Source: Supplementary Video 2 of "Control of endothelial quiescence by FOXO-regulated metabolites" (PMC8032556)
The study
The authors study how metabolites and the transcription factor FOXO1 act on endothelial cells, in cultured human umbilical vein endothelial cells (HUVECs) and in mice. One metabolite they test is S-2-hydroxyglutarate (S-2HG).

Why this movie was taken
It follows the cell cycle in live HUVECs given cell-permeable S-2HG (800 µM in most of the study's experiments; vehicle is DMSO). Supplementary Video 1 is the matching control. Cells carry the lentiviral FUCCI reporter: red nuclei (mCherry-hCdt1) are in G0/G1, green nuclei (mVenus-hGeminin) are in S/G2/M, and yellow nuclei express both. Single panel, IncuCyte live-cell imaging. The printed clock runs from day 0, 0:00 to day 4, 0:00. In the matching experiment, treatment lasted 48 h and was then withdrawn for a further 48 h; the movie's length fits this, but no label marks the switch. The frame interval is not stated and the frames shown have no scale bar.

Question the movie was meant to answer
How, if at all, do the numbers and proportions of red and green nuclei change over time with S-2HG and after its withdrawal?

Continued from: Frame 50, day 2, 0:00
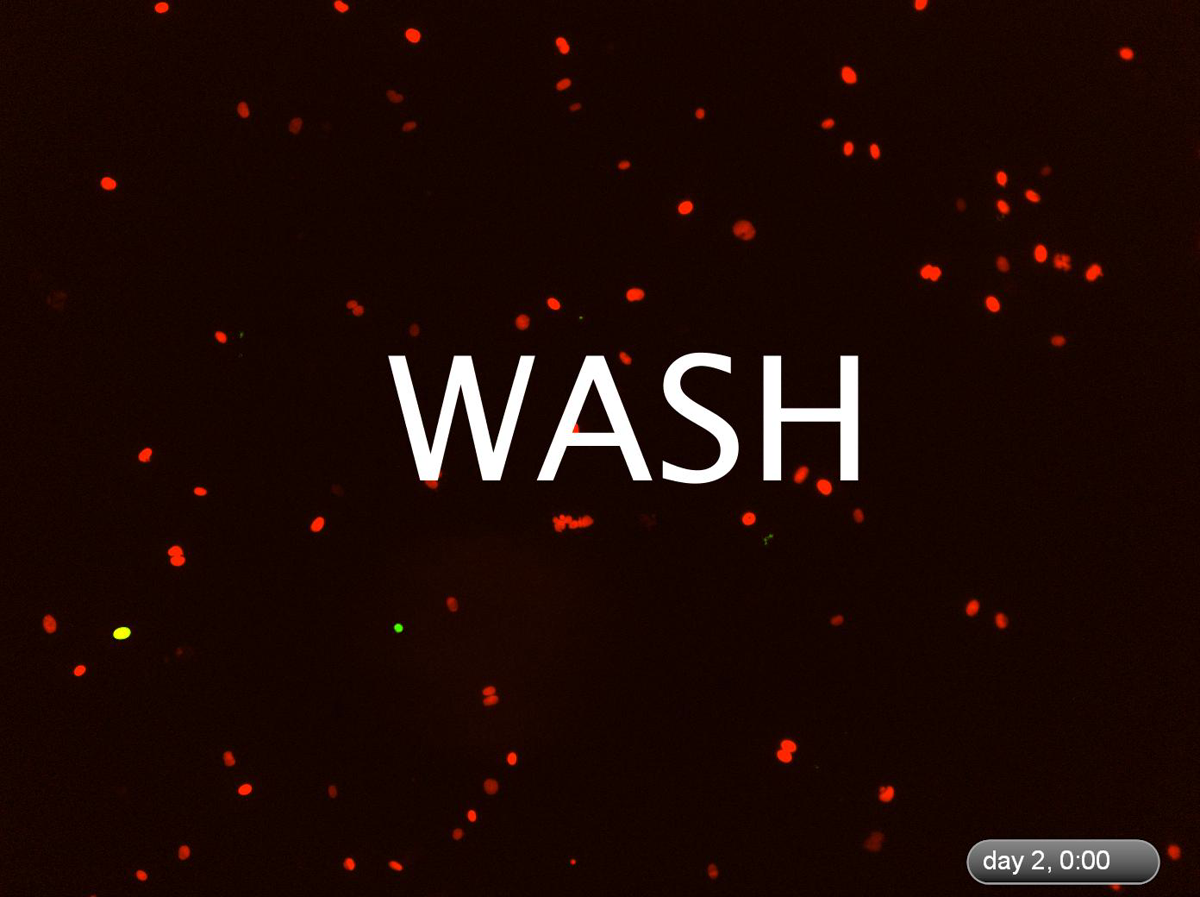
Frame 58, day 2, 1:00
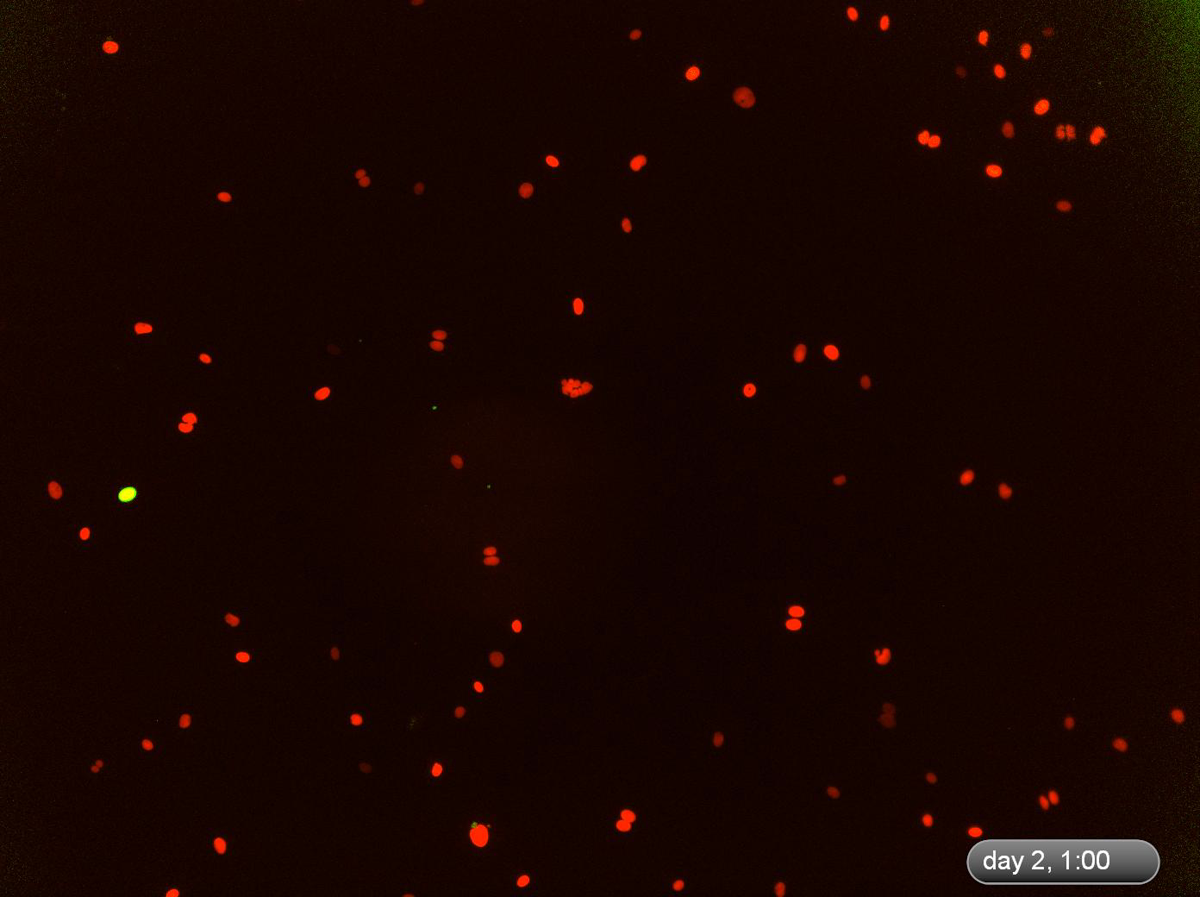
Withdrawal has not yet restarted the cycle, as expected after one hour: no hCdt1-only nucleus that can be matched across the wash has gained hGeminin or divided. The culture shifted relative to the field, so cells newly in view, including a large hCdt1 nucleus bordered by hGeminin specks, are not new events.

The wash separates attached cells from loose material. The small round hGeminin body, the hGeminin fragments and at least one faint, speckled hCdt1 remnant have gone, while nearly all compact hCdt1 nuclei keep their relative positions. This supports the reading that those bodies were dying cells or debris, and shows that the arrested cells remain adherent.

The multilobed hCdt1 cluster is also retained and draws together, so it probably belongs to a living cell, and most tight pairs remain paired. The double-positive nucleus persists and looks slightly richer in hGeminin relative to hCdt1; this could be an early advance into S, but one time point cannot distinguish that from a focus or exposure difference.

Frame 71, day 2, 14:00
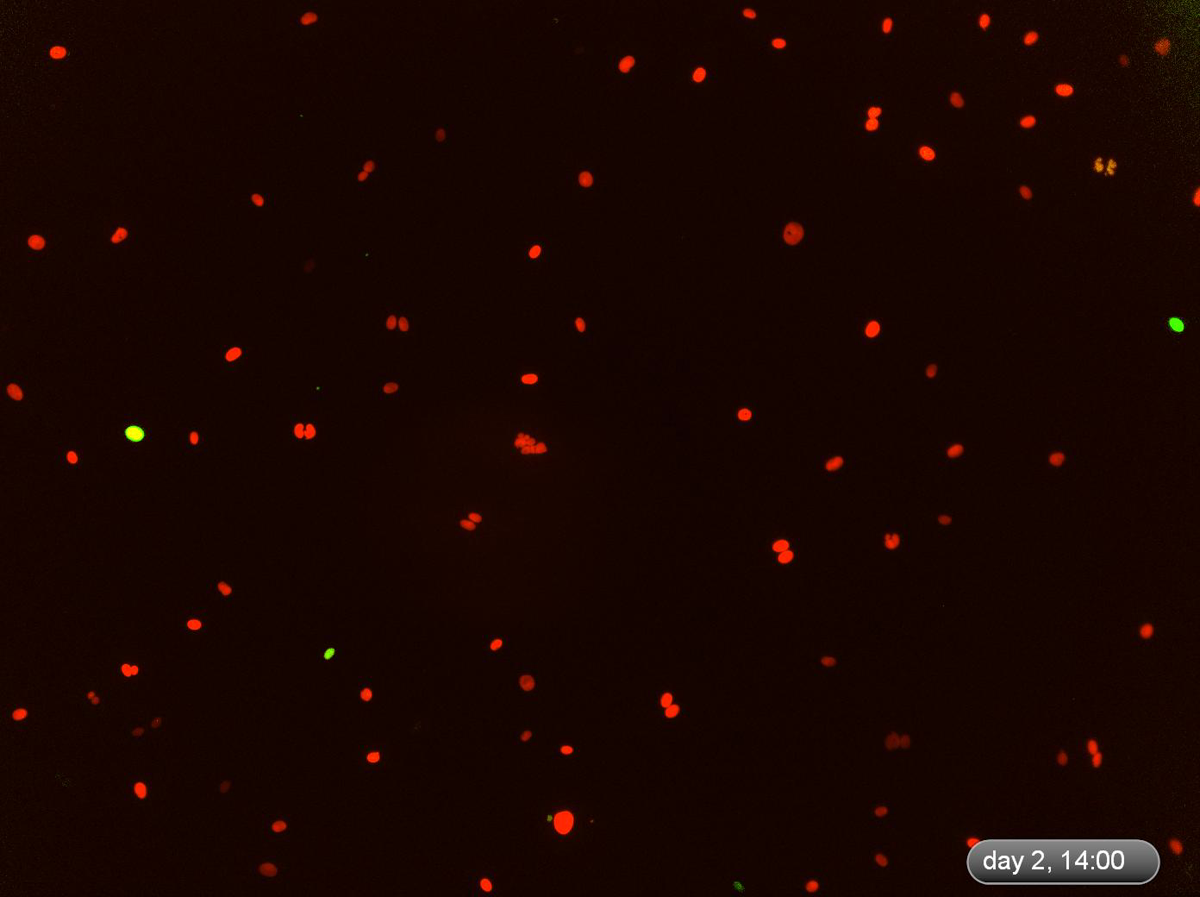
Withdrawal is followed by the first return towards S phase, but in only a few cells and not always completed. A dim hCdt1 nucleus that stayed in place since the wash turns hGeminin-rich between 12:00 and 14:00, the clearest sign of S entry. Near the right edge, another hGeminin nucleus appears by 8:00 and brightens steadily, from a cell with little or no visible hCdt1.

One hCdt1 nucleus gains hGeminin by 3:00 and is strongly double-positive through 10:00, then loses hGeminin by 12:00 without losing hCdt1 or dividing. A tight pair rises weakly and falls back together, supporting binucleation. APC/C has probably switched off and back on before S was established, so hGeminin gain alone does not prove recovery.

A lobed nucleus also gains hGeminin and keeps it, so some abnormal cells respond. The old double-positive nucleus still retains hCdt1. Most cells remain hCdt1-only, and I see no division. Fresh medium could contribute to this restart.

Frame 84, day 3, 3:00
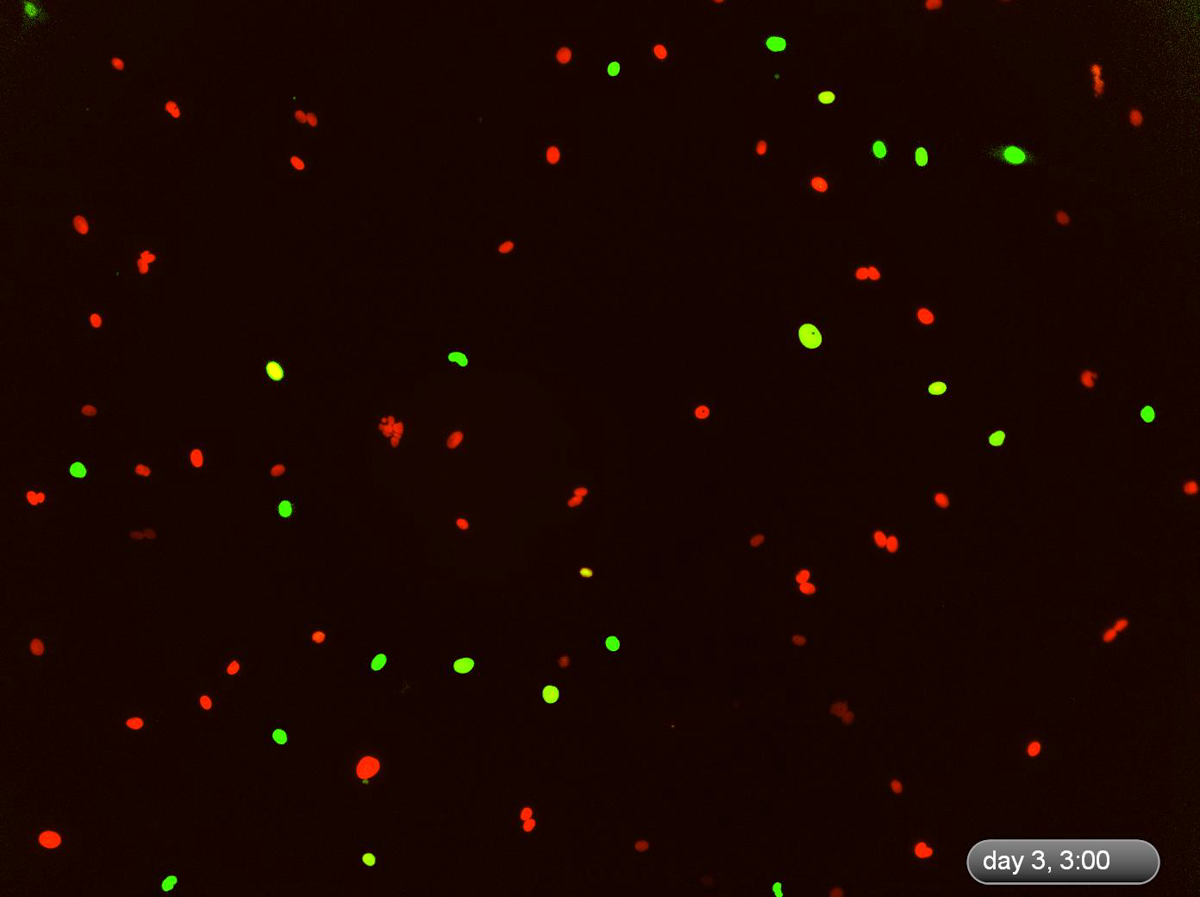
Withdrawal is now followed by broad re-entry into S phase, so for many cells the arrest looks like reversible quiescence rather than senescence. hGeminin-positive nuclei rise from about five to two dozen, mostly after 16:00, while hCdt1-only cells fall to just over 50. That lag of roughly 16–27 h fits the climb from G0 to S known in other cells. At right, two double-positive nuclei lose hCdt1 and become hGeminin-rich over about four hours, as expected when S phase is established. Others become hGeminin-rich with little visible hCdt1 beforehand.

Abnormal cells respond too. The very large nucleus that left S/G2 undivided on day 0, about twice the usual area and probably tetraploid, gains hGeminin from 23:00 and keeps it. One tight pair near the left edge gains it in both nuclei from 16:00 and keeps it until it leaves view. The nucleus that lost hGeminin by 12:00 gains it again from 22:00, so an aborted attempt need not be final.

The multilobed cluster and most tight pairs remain hCdt1-only, the lobed nucleus has lost hGeminin again, and the old double-positive nucleus is still stalled. One hGeminin nucleus swells at 2:00 and is gone an hour later without visible daughters. I see no clear division; fresh medium may contribute.

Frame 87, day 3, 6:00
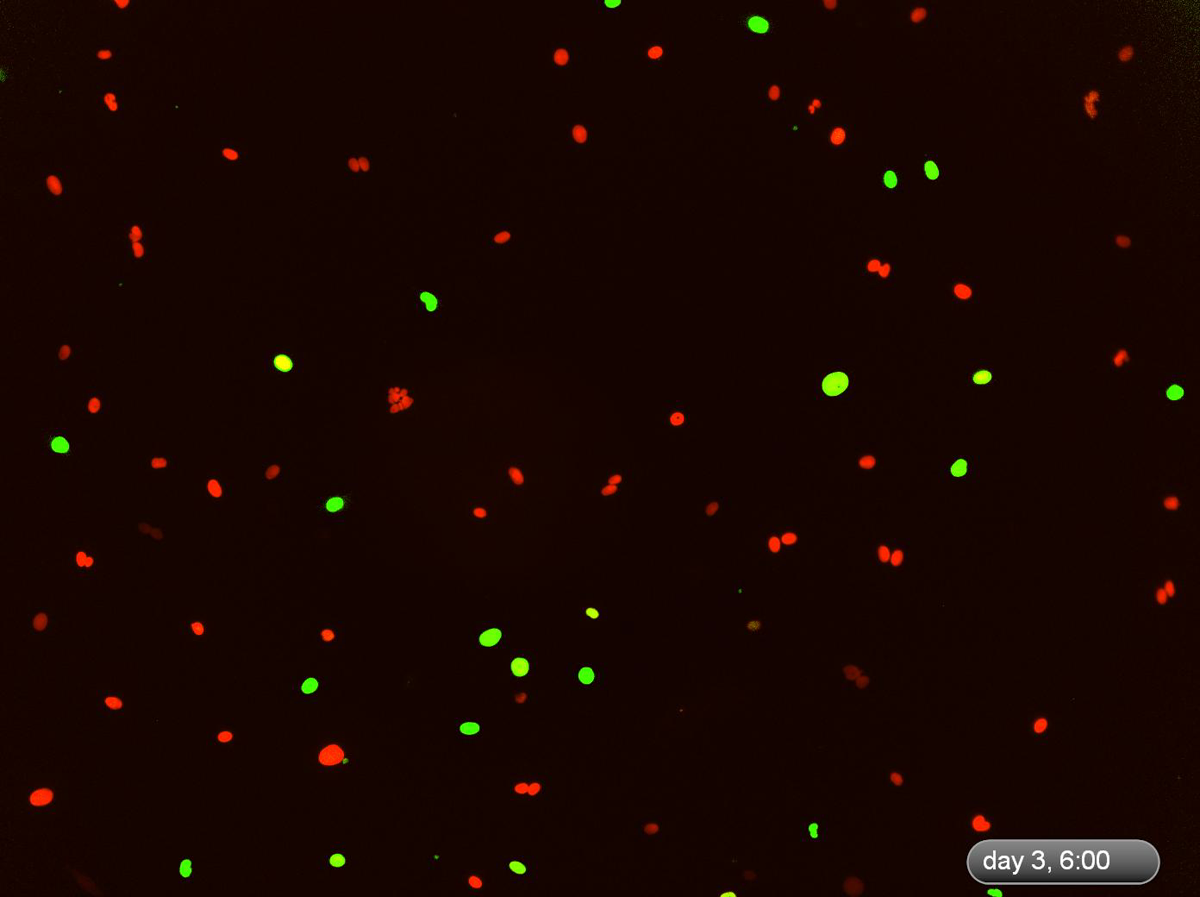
The S/G2/M compartment has levelled off at about two dozen nuclei, because slower entry is now balanced by exits. A dim hCdt1 nucleus just right of centre gains weak hGeminin at 6:00, perhaps starting G1/S. A small double-positive nucleus loses hCdt1 relative to hGeminin; it has carried hGeminin for about nine hours, so it is more likely in late S or G2 than newly entering.

Two exits near the top right stand out. One hGeminin-rich nucleus that still held hCdt1 widens at 5:00, then loses hGeminin within an hour. A small, lobed hCdt1 body and a hGeminin speck lie in its place, suggesting APC/C-driven exit through failed mitosis, though two unresolved daughters are possible. It had kept hCdt1 throughout some thirteen hours of hGeminin, so holding both reporters does not by itself mean a G1/S stall. Its neighbour, with hGeminin spread beyond the nucleus, fills evenly into one smooth, pointed body at 5:00 and is gone at 6:00. Mitotic entry followed by hGeminin loss is likely, but I see no daughters.

The polyploid nucleus keeps hGeminin, while the multilobed cluster and tight pairs remain hCdt1-only. I still see no clear division, so withdrawal restores S entry more convincingly than cycle completion.

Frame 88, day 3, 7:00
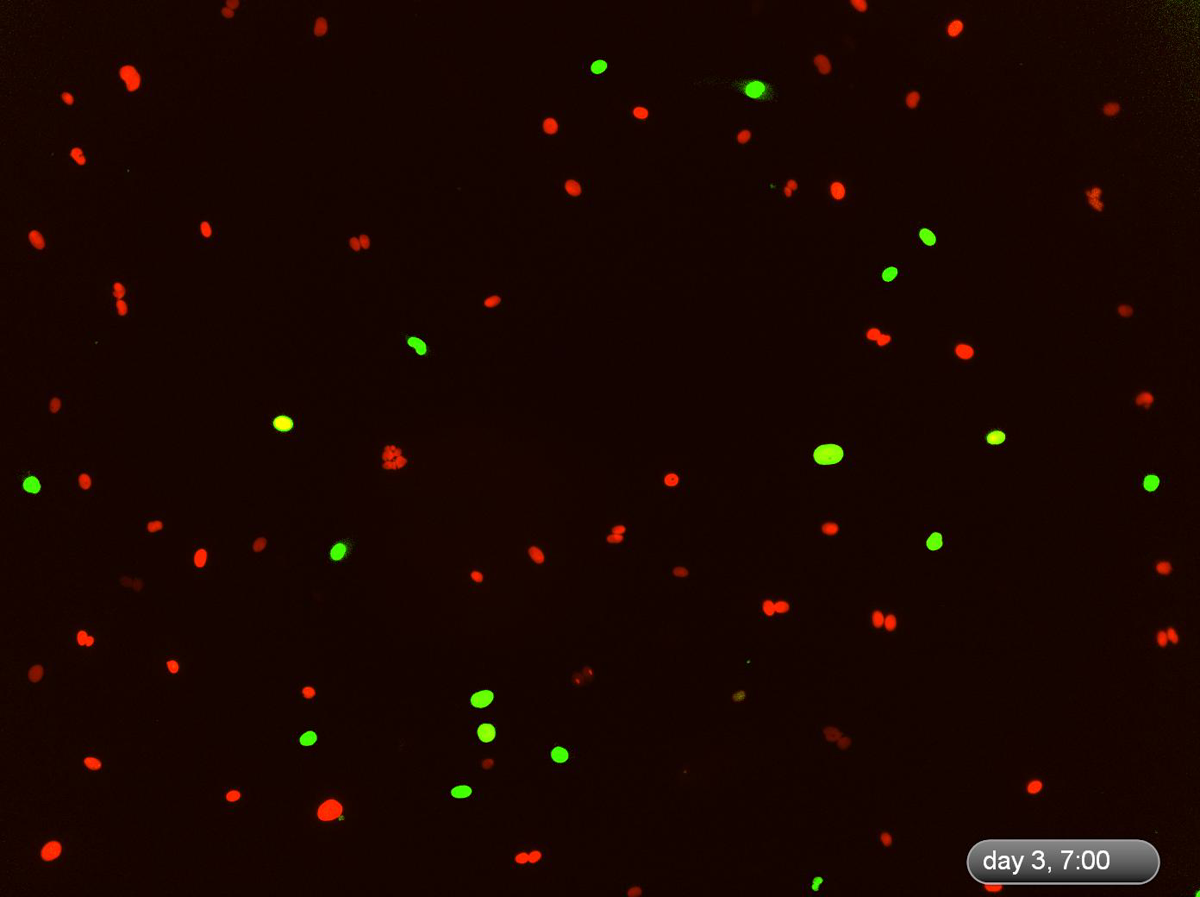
The re-entered cells are mostly holding in S/G2, but one now appears to be completing mitosis. Just right of centre, in the lower half, the small double-positive nucleus loses its hGeminin within the hour after about ten hours of carrying it, leaving a dim hCdt1 smear with two bright specks side by side. Rapid loss fits APC/C-driven destruction at anaphase, and the two bodies are probably separating daughter nuclei.

Near the top right, the lobed hCdt1 body left an hour earlier now shows two touching parts, supporting nuclear division without separation. Near the top, a hGeminin nucleus has signal spreading into the surrounding cytoplasm while its nucleus stays compact. The neighbour lost at 6:00 did the same before filling evenly, so this cell may be approaching mitosis, although temporary leakage is possible. The weak double-positive nucleus has not brightened, so its S entry remains unproven.

The polyploid nucleus keeps hGeminin, the old double-positive nucleus remains stalled, and the multilobed cluster and tight pairs stay hCdt1-only. Fewer hGeminin nuclei are in view mainly because the field shifted, carrying several past the lower edge.

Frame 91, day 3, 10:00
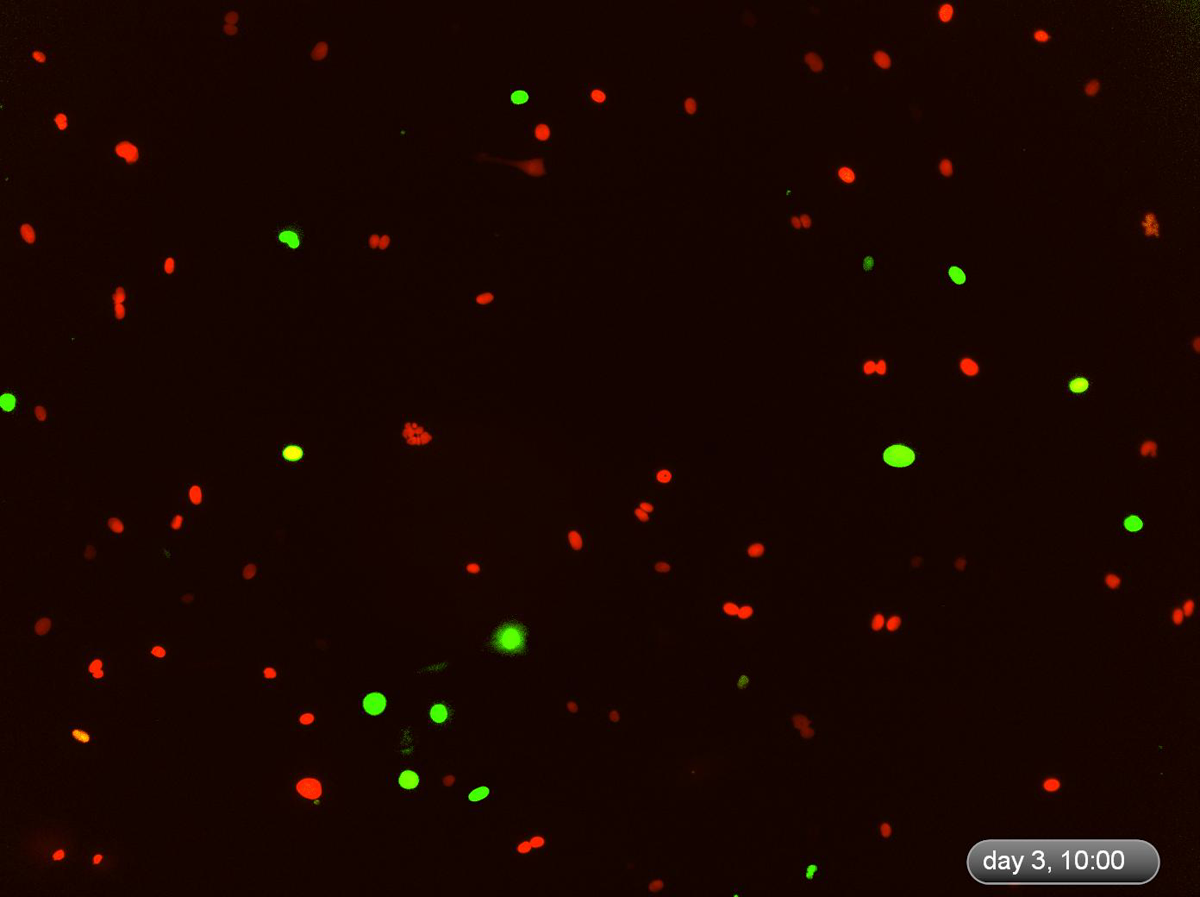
Withdrawal is now followed by completed division. The small cell whose hGeminin vanished by 7:00 has two separate hCdt1 nuclei moving apart. To its right, a hGeminin nucleus swells at 8:00 and by 9:00 is replaced by two dim hCdt1 nuclei that then move apart. APC/C-driven hGeminin loss with cytokinesis best explains both.

Some hCdt1-only cells probably divide too. At lower left, one spills hCdt1 through a spindle-shaped cell at 9:00 and becomes two smaller nuclei by 10:00. A dim pair that had travelled together merges into one smear at 8:00, then separates, so a probable binucleate cell may have divided. Another hCdt1 nucleus near the top has just turned diffuse. If these are mitoses, missing hGeminin expression or incomplete hCdt1 destruction makes hCdt1-only an imperfect G0/G1 label.

Other exits remain ambiguous: one spindle-shaped cell fills with hGeminin, shrinks to one small body and vanishes, and the nucleus that was leaking near the top fills evenly at 8:00 and is gone by 9:00 without visible daughters. Another hGeminin nucleus is now diffuse, perhaps entering mitosis. Near the top right, the two nuclei left by the earlier exit stay touching, unlike these sisters. At left, an hCdt1 nucleus gains hGeminin. The polyploid and stalled double-positive nuclei persist.

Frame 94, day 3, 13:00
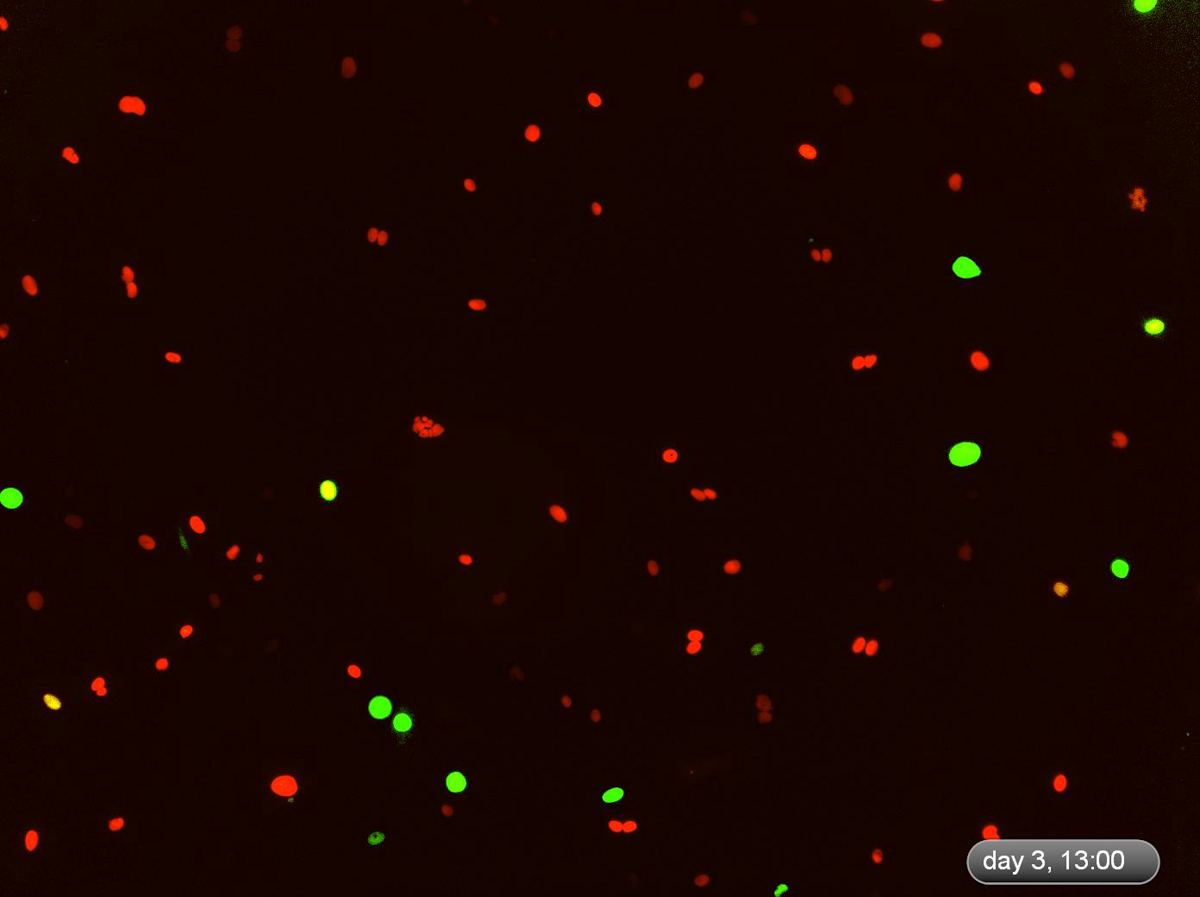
Released cells are now completing the cycle. The cell with diffuse hGeminin at 10:00 in the lower centre becomes compact and round at 11:00, then gives way by 12:00 to two dim hCdt1 nuclei that move apart. This confirms mitotic entry and indicates APC/C-driven hGeminin loss with division.

The diffuse hCdt1 cell near the top also divides by 11:00, and another at left smears at 12:00 and resolves into two small nuclei by 13:00. This strengthens the view that some cycling cells escape the hGeminin readout, so "hCdt1-only" overestimates arrest. True sisters separate within hours, whereas the long-lived tight pairs stay together, supporting binucleation.

Other exits are unresolved: hGeminin fills a spindle-shaped cell at 11:00, then vanishes, and a top hGeminin nucleus swells at 12:00 and is gone at 13:00. Meanwhile, an hCdt1 nucleus at right gains hGeminin without losing hCdt1, so it may be attempting G1/S but S entry is unproven. The polyploid nucleus, stalled double-positive nucleus and multilobed cluster are unchanged.

